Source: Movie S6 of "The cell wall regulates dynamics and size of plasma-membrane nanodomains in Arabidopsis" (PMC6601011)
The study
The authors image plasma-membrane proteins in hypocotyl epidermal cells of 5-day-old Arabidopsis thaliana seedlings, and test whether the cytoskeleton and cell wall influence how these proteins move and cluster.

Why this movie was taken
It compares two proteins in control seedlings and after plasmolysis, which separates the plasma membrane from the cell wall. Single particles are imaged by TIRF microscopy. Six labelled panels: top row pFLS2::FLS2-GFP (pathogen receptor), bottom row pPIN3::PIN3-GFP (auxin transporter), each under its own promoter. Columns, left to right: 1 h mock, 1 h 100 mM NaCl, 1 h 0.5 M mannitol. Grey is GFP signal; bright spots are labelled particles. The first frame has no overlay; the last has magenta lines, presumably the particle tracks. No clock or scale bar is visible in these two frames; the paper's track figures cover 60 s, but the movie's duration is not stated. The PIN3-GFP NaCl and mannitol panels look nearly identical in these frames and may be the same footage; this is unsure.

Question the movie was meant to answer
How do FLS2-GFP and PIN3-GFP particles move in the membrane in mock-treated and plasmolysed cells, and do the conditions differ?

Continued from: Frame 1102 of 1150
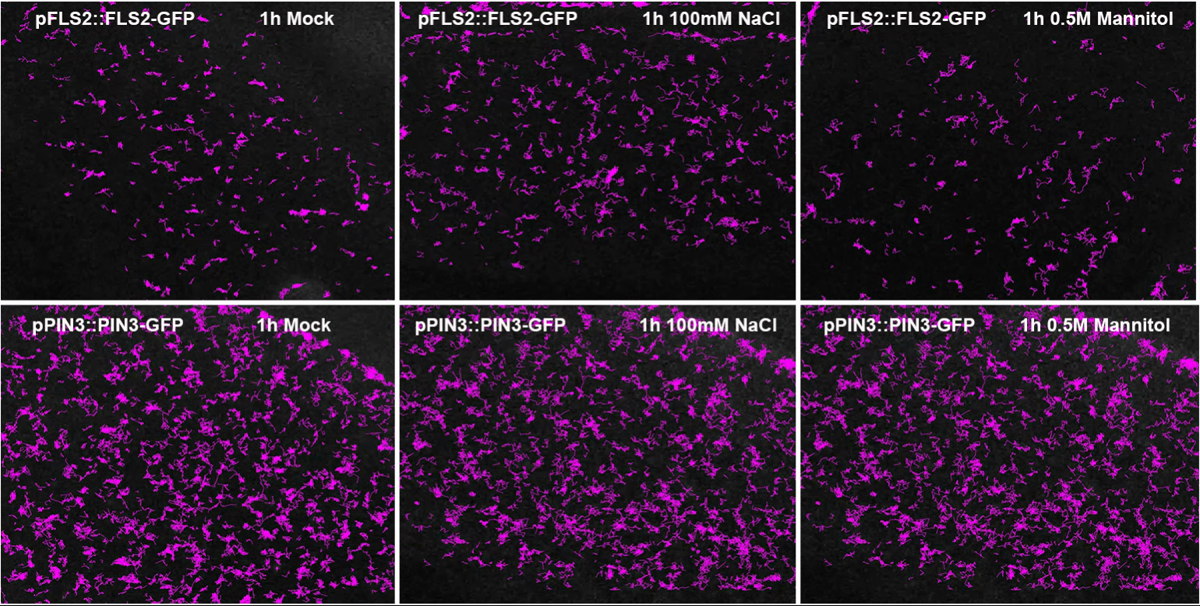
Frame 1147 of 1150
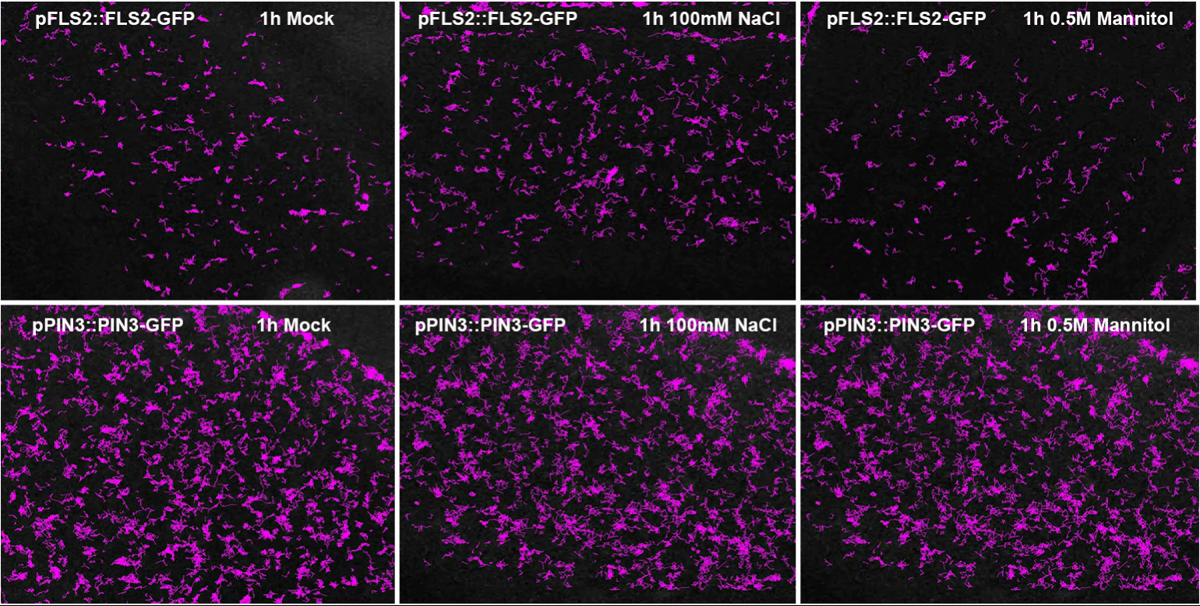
FLS2 shows no new movement above flicker in mock and NaCl over this short interval and adds only a few short pieces in mannitol, while PIN3 adds a few. Their detectable pools have run down, most likely through bleaching. The movie ends with tracks laid down fastest at the start, although roughly half of the recorded area was added after frame 238.

In that record, FLS2 and PIN3 mostly wander locally along bent paths. A few FLS2 tracks reach farther in NaCl and mannitol than in the mock cell early on, but the typical track is alike in all three. The two solutes are also not equal doses: 100 mM NaCl supplies only about 0.2 osmol per litre against 0.5 for the mannitol, so it may lower turgor without pulling much membrane off the wall. If wall separation alone freed FLS2, mannitol should then show the larger effect, and it does not. Sodium can also alter pectin and signalling, and single cells vary.

Looser wall restraint on FLS2 is therefore plausible but unproven without measured diffusion rates. PIN3's response to each solute stays unresolved, because its treated panels match to the end.

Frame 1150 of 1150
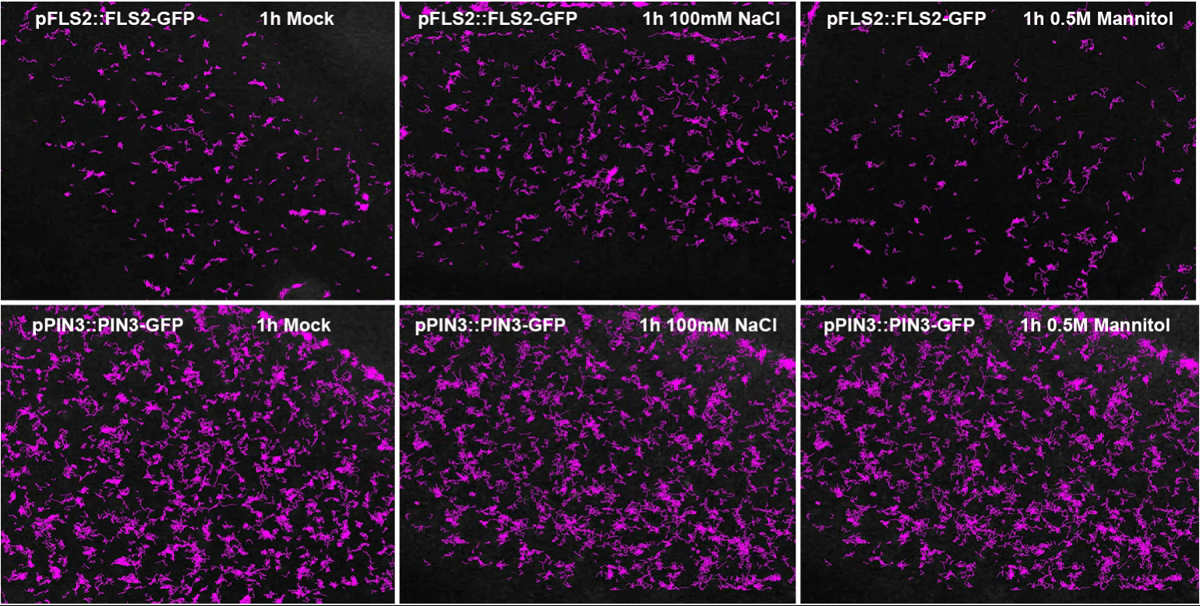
FLS2 and PIN3 show no new movement in any condition over these last three frames, as expected for such a short interval with few labelled clusters still bright enough to follow. The stillness belongs to the accumulated record and does not show that the proteins have stopped moving.

One earlier reading needs softening: I took the long, winding FLS2 paths in mannitol as receptors wandering far, but the longest chain there was assembled from compact tracks made at different times, so it is several locally moving clusters whose tracks touch. The longest shapes in NaCl may partly be the same, because its tracks are crowded. That leaves little visible difference between the treated and mock cells, with only one cell per condition. Looser wall restraint remains a reasonable mechanism, but testing it needs displacement measured for each particle over time, in independent cells.

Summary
FLS2, a flagellin receptor, and PIN3, an auxin exporter, move as clusters in the outer plasma membrane of hypocotyl epidermal cells, where the wall, the cortical cytoskeleton and lipid packing can restrict diffusion. Plasmolysis probably loosens wall contact, although no membrane-wall gap is resolved here.

At frame 1, after an hour of treatment, both proteins are punctate; PIN3 is denser, and FLS2 is dimmest in mannitol. From frames 46 to 238, particles wander around their starting points along bent paths, more like thermal diffusion than sustained transport. By frame 238, typical FLS2 tracks are compact in all three conditions, and only the longest few reach farther in NaCl and mannitol than in mock.

Track growth then slows as GFP fades, but it does not stop early: roughly half of the final track area is added after frame 238. FLS2 declines fastest in mock and mannitol. In NaCl it stalls until about frame 430, then keeps adding short tracks to about frame 1100, as PIN3 does in mock and treated panels. Bleaching probably explains the decline better than immobilisation. In mock, one bright FLS2 body makes a long, directed run at about frames 475–600. Frame numbers cannot be converted to seconds.

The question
The movie answers partly. FLS2 and PIN3 mostly move locally along bent, folding paths, with no sustained directed flow (frames 46–238). FLS2 shows no clear difference between conditions: tracks of equal age spread about equally in mock, NaCl and mannitol, and only a slightly longer tail in the treated cells hints at weaker wall restraint. Mannitol, the stronger osmotic dose, is not more affected than NaCl. Track spread mixes speed with how long each particle stays visible, so a real change in diffusion could be hidden. PIN3 covers more membrane than FLS2 in mock mainly because more particles are tracked; its young tracks also spread somewhat wider, though crowding may join them. PIN3's treatment response cannot be judged, because the NaCl and mannitol panels show the same recording. Diffusion rates and replicate cells are needed.

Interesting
FLS2 in mock is carried along a nearly continuous path at frames 475–600, with its GFP signal at the advancing tip, and a neighbouring bright spot makes a shorter run at about frames 550–630. I am confident the first is one moving body. It could be an endosome or secretory vesicle on the cytoskeleton, since FLS2 is endocytosed constitutively (PMC11268883), or an unusually mobile cluster. Endosome and cytoskeleton markers, with latrunculin or oryzalin, would help decide. The similar-looking row in mannitol (complete by frame 1102) is separate local tracks lying end to end.

FLS2 leaves both compact knots and extended paths within the same mannitol cell (frame 238). Patches of remaining wall attachment, like the Hechtian reticulum of plasmolysed hypocotyl cells (PMC5853952), or differing cluster sizes could cause this, but touching tracks could too; my confidence is low. Mapping diffusion against a wall stain and cluster brightness would test it.

FLS2 tracks line up along one cell edge in NaCl (from about frame 238), and PIN3 tracks crowd a cell margin in all its panels. Tracks of the small membrane protein LTI6b also crowd a bright margin in the paper's companion plasmolysis movie, in mock cells too. That favours membrane curvature within the TIRF field over channelling specific to these proteins. Confidence is moderate. A uniform membrane marker and three-dimensional imaging would separate these.

